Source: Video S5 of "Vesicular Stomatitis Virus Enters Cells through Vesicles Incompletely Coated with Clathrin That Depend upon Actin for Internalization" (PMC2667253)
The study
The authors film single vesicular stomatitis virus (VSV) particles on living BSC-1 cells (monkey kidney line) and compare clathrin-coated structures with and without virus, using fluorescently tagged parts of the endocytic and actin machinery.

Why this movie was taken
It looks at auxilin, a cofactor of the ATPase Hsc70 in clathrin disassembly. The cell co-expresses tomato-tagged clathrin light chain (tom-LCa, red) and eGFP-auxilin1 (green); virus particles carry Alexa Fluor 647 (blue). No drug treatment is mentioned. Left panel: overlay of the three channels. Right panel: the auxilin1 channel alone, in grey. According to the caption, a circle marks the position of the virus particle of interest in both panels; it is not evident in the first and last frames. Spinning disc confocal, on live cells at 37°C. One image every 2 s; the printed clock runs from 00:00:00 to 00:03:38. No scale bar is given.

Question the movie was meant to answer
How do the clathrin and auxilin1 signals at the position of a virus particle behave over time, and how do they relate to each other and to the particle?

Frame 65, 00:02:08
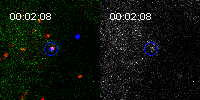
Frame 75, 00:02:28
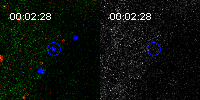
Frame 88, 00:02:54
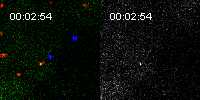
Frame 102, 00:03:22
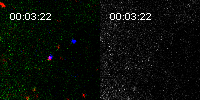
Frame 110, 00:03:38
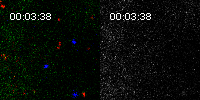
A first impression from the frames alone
The virion gathers clathrin a second time after an auxilin1 burst, then separates from it without a second burst. Seen: tom-LCa is absent from the particle from about 142 s to the mid-180s, then overlaps it from about 186-188 s, is compact at 202-204 s (about half the first coat), shifts to one side by 206-208 s, and fades near the old site after the particle leaves. No auxilin1 focus appears, and the second virion stays free of clathrin, so neither bleed-through nor background explains it. Established: some endosomes carry clathrin. Inference: the virion is in an early endosome with a clathrin domain that is not a budding vesicle. The alternative is an abortive second surface coat, which would mean the auxilin1 burst was not a reliable sign of entry. The patch falls outside the authors' circled interval and is not explained by the background.

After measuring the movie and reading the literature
Virus gains clathrin again after its coat falls
About 45 seconds after one virus particle lost the clathrin coat that took it in, a new clathrin patch built up beside it for about 20 seconds and was left behind; it is probably a clathrin patch on an endosome carrying the virus, but no endosome marker was filmed.

The decisive tests, AP-2, an endosome marker and an acid wash in this same cell, cannot be run on this material. What follows is therefore seen for clathrin and inferred for its location.

The movie follows one VSV particle through a textbook entry event: clathrin builds up, auxilin1 flashes at about 126 s, and the coat is gone by about 138 s. The first reader noticed that clathrin comes back. It does. After a gap near background, tom-LCa on the particle rises from about 186 s, peaks at 204 s, and is left behind when the particle jumps away at 210 s. None of 1,500 shifted copies of the track gave as much signal, and the neighbouring virion has none.

Two details need correcting. The second patch is not simply half a coat: the clathrin label bleaches, and the patch is as bright as the brightest spots present at that time. And auxilin1 is not wholly missing. There is no burst like the first, but a weak signal sits at the patch and is clearest at 208-210 s as clathrin falls. A small burst in proportion to a small coat cannot be excluded, so the missing burst should carry little weight.

Other movies give the main support. In Video S3 two virions lose their coats after strong dynamin2 signals, then regain clathrin, on one side of the particle, with little dynamin2. In Video S2 a virion that has lost AP-2 and clathrin apparently jumps and then travels with a one-sided clathrin patch that looks free of AP-2; its identity is inferred, and the printed clock spoils the amounts. The S6 virion gains nothing in about 100 s. The count is 3 of 4 continuously tracked virions, or 4 of 5 with S2, all from events the authors chose to show.

The best reading is an endosome bearing a clathrin patch, about 70%. A neighbouring surface pit is the main rival: here the patch is offset, stays behind, and may end with a little auxilin1. A second surface coat is less likely but not excluded.

The paper does not describe the event. Figure 4A plots only the first coat, and Figure S3 has no such fate. But the Methods exclude 'endosomal virions' colocalized with clathrin, so the authors knew the class. Related papers opened in passages describe one clathrin episode. I rate this a modest new case of a known kind: regained clathrin in a few tracked particles, whose frequency and membrane remain untested.

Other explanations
1. Chance neighbour: an ordinary surface pit forms within 3 px of the virion (about 18%). For: the patch is offset by 1-2 px, stays when the particle leaves, lasts about 20-35 s, and a weak auxilin-like signal appears as it vanishes. Against: simple geometry gives about 4% for a new track near a random point in the last 80 s; shifted tracks reached this signal in 0 of 1,500 draws; it recurs in S3 and probably S2.
2. A second surface coat on a virion that was never taken in, or was released again (about 10%). For: the particle stays within a few px from 138 to 166 s, and its fastest movement comes only after the second clathrin loss, which matches the paper's sign of internalization. Against: a full auxilin1 burst accompanied the first coat loss; the particle shifts about 8-10 px at 166-174 s, before the second clathrin; AP-2 looks absent (S2) and dynamin2 is near absent (S3) in similar patches. AP-2 was not imaged in this cell.
3. Artefact such as bleed-through, focus, bleaching or repeated frames (under 2%). Against: the neighbouring blue particle has no red, overall red is falling while this spot rises, and no frames are duplicated.

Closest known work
Nearest: PMC2667253 (source; opened, passages read, Figures 4 and S3 viewed): same data; names 'endosomal virions' colocalized with clathrin as an exclusion class. Left as new: the sequence in single tracked particles, coat loss with auxilin1 or dynamin2 burst, then clathrin regained 20-60 s later.
PMC2947997 (opened, passages read): same laboratory, VSV and its short DI particle; one AP-2/clathrin episode, then transport inward; no regained clathrin in the passages returned.
PMC2592694 (opened, passages read): dengue virus tracked with clathrin, and separately with Rab5/Rab7; one clathrin episode, then endosomes; no second clathrin episode in the passages returned.
PMC13522860 (not opened; search opening only): review stating that clathrin coats exist on endosomal sorting domains; same kind of structure, not virus-specific.
Endosomal clathrin (flat, AP-2-free, Hrs-linked) is established knowledge, recalled and not tested by reading here.

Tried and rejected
Bleed-through from the virus channel: rejected, neighbour virion has no red. Chance overlap: two nulls, made unlikely but not impossible. Total absence of auxilin1: rejected as too strong. 'Half the first coat' as a molecule count: rejected because of bleaching. S2 virions 1 and 2 after uncoating: tracks jump to or merge with other particles, not used. S2 AP-2 ratio: clock digits lie in the background ring, so the numbers, including positive green after frame 200, are not used as amounts. The second S3 virion is close to another clathrin spot, so its significance is lower (p 0.0125). Seven literature searches gave no report of regained clathrin on a tracked virion; this is a limited search.

